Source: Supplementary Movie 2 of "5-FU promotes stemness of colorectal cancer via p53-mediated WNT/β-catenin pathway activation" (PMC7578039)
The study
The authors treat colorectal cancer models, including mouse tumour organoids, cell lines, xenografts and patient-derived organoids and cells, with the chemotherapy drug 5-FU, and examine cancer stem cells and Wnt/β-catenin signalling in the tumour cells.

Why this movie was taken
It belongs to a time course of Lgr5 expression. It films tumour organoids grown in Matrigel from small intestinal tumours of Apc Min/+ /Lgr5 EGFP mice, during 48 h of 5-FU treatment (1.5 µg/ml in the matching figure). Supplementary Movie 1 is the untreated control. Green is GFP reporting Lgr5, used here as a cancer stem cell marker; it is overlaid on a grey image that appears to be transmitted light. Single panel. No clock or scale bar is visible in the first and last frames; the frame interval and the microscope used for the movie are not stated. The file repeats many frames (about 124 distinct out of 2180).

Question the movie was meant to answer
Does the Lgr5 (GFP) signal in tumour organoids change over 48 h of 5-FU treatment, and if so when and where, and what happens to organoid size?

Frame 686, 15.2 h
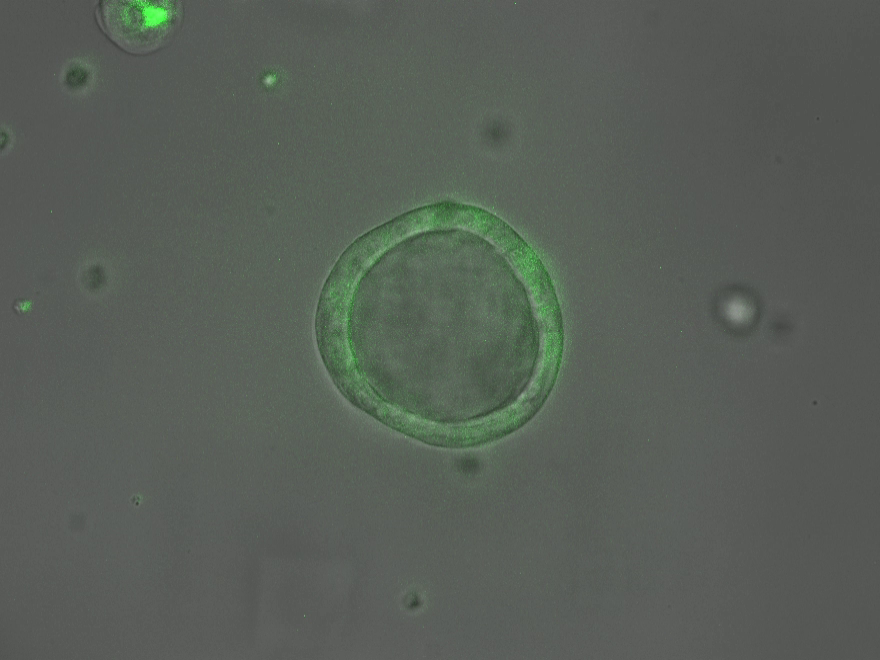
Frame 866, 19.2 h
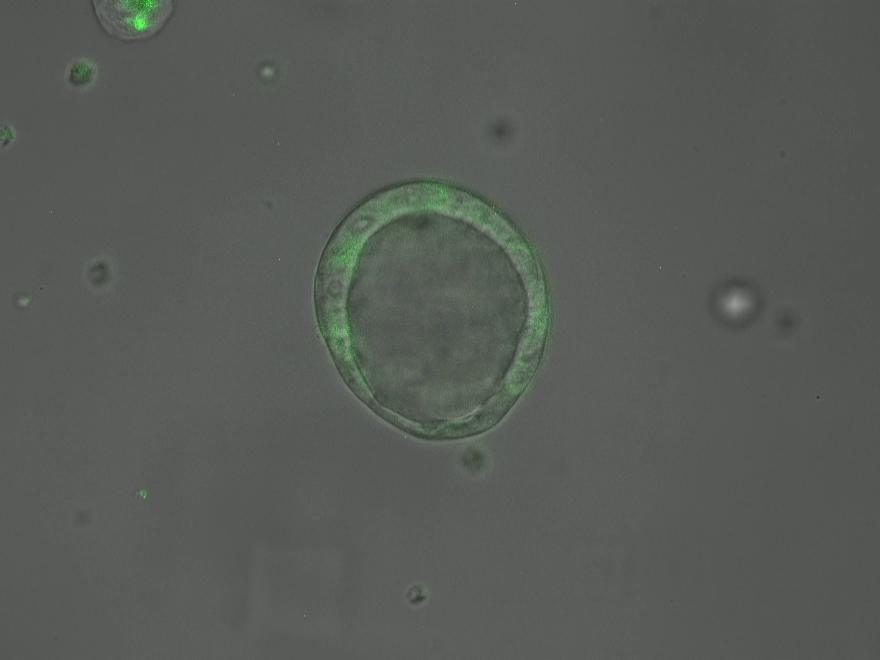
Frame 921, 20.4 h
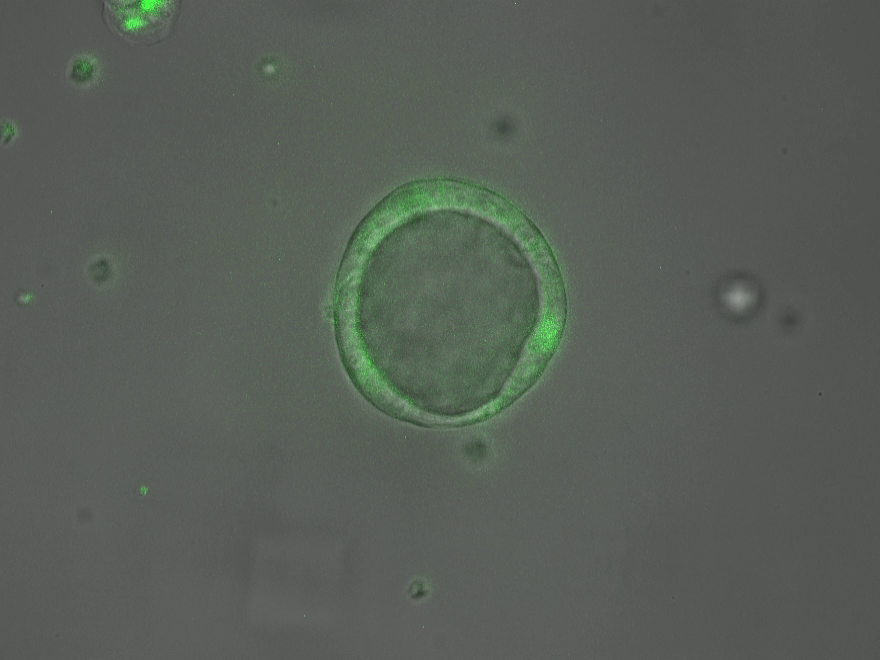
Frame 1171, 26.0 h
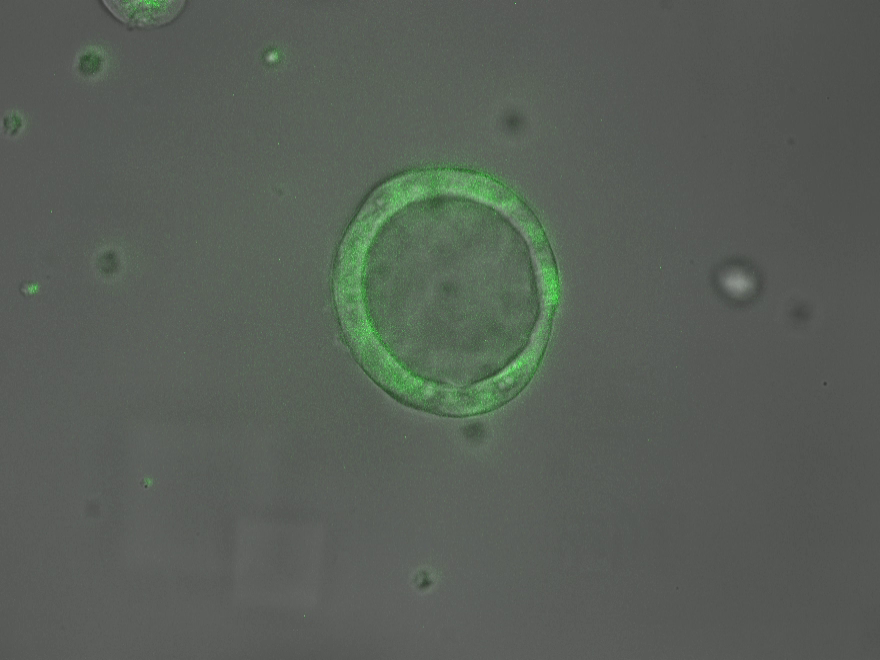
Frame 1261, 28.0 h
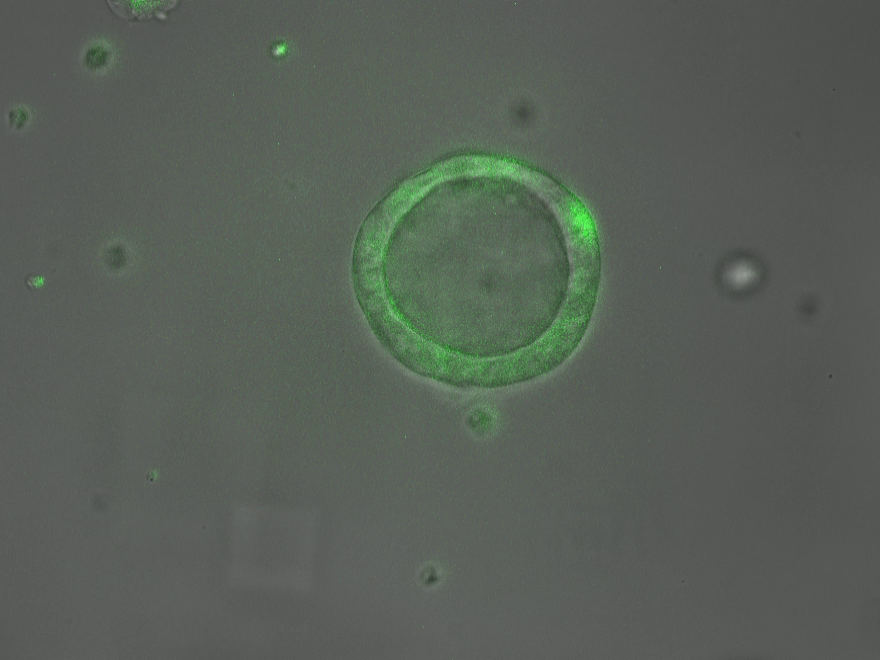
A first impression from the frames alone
Wall-wide Lgr5-GFP parts from the control at about 12-15 h and stays high, without visible cell loss. GFP is near background at 0 h, rings the wall by 15 h and remains around most of the ring at 48 h. According to the notes the control rises in step to about 12 h, then levels off and fades after about 20 h. Because the wall keeps rotating and tilting, a ring that stays positive samples many cells, and no widespread shedding or death is visible. Inference: sustained or induced Lgr5 in existing cells fits better than survival of a pre-existing Lgr5-high minority. GFP is stable, so lower dilution in cells that stop dividing could also keep the wall bright without more transcription; the control's growth would dilute its reporter. That dilution explanation is not considered in the notes and matters for the claim.

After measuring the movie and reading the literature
Drug-treated organoid brightens all round; control also fades
In one pair of movies, a tumour organoid given the chemotherapy drug 5-FU stops growing and glows more for a stem-cell reporter around its whole wall, while the untreated one grows and later fades; the paper already reports this, and its own Wnt-blocker test argues that growth arrest alone does not cause the glow.

First, what is missing: one treated and one control movie, no exposure reference, no destabilised or constitutive reporter. The movie cannot assign a cause.

Seen, in 1 of 1 treated organoid: wall green equals the control's until about 12 h on the nominal clock, then climbs and stays high. The control levels off and fades. The ratio goes from about 1 to 1.6 at 14-16 h, 3-4 near 30 h and about 8 at the end. The dimmest sector of the treated ring rises four- to six-fold, though the ring stays uneven, so a few bright survivors do not explain it. Section-integrated green rises 4.4-fold with little change in outline area.

Several measurements cut against a clean reading. Green dips together in both movies at the start, 2.8, 11.2, 19.2 and 47.6-48 h, and more deeply in the control, so the ratio does not cancel them. Free particles in the treated field brighten in the window of the steep rise, one of them about nine-fold overall. The control's section total nearly doubles then, though its wall does not, and its fade starts at the 19.2 h interruption. Timing and amplitude are therefore approximate. By eye, Fig. 1e's '48 h' panels match frame about 1317 in both movies, 60% through the file, so the nominal hours conflict with the figure's labels. The paper's graph shows significance from 24 h.

Does lost dilution explain the glow? The reader was right that the movie alone cannot tell. The control's fading supplies about half of the late log divergence, about a third at the frame matching the '48 h' panel, and it exceeds what area growth predicts. The paper, however, contains a near-direct test. In Fig. 5a, organoids given 5-FU with the WNT-secretion blocker LGK-974 also look small, but their GFP stays at control level (about 48 against 107 with 5-FU; n=3), and LGK-974 alone does not lower it. Small size without WNT secretion does not make them bright. Lgr5 mRNA is up about 1.55-fold (Fig. 1d), beta-catenin rises (Fig. 2d), and sorted Lgr5-negative cells become GFP-positive (Fig. R6). Induction is best supported, about 65%; retention alone is unlikely; optical drift remains the main worry for this movie.

Novelty is low: the rise, its timing and induction versus survival are in the paper or its review file. What is left is caution about the movie. A patient-organoid study saw LGR5 mRNA slightly down after five days of 5-FU, so no wider rule is claimed.

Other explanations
1. Retention only, synthesis unchanged: about 8%. For: no growth, slow plateau, control dims as it grows. Against: Fig. 5a small 5-FU + LGK-974 organoids stay dim; mRNA rises. A fixed GFP pool cannot raise section total; constant synthesis could. 
2. Optical or exposure drift as main cause in this movie: about 17%. For: shared dips, free particle brightening up to 9-fold, control total doubling in the same window, control fade starting at an interruption. Against: control wall mean does not rise with them; the parting continues smoothly after 20 h; the paper's n=4 time course agrees. 
3. Survival of an Lgr5-high minority: about 5%. Against: whole ring rises, outline area steady, Fig. R6. For: the ring remains uneven, and some debris is seen. 
4. Wall thickening or autofluorescence: about 5%. For: measured wall thickness rises from about 23 to 34 px. Against: the mean wall signal, not only the total, rises; mRNA agrees. No GFP-negative 5-FU control was found.

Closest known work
Nearest: PMC7578039 (source; passages and figures opened): same organoids, same rise, same induction conclusion. Left over: the movie-level cautions (shared intensity dips, clock mismatch, control fade). 
PMC7019342 (opened in passages): patient-derived colorectal organoids after five days of 5-FU show LGR5 mRNA slightly down at 1 uM (0.88-fold), CLU and ANXA1 up; differs in species, dose and time, and opposes a general rule of LGR5 induction. 
PMC7926445, PMC9592560 (abstracts only): tumour stem-cell plasticity. PMC12151482 (abstract only): stable protein diluted by growth, general theory.

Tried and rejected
Circle fits too loose, replaced by polar edge tracing. Local-ring subtraction made control totals negative because of haze; floor-subtracted totals used. Free particles rejected as calibration: they disagree with each other (one about 9-fold up, one up then down), but they still count against a clean intensity scale. Saturation: fraction of saturated wall pixels rounds to 0.00 in every listed 5-FU point. My earlier statement that more than half of the divergence is control loss rested on late control frames with poor tracing; with reliable frames it is about half, and at the '48 h' matched frame about one third. A 72 h clock (1 h then 0.5 h steps) fits the matched panels roughly but is guesswork; matching is by eye.

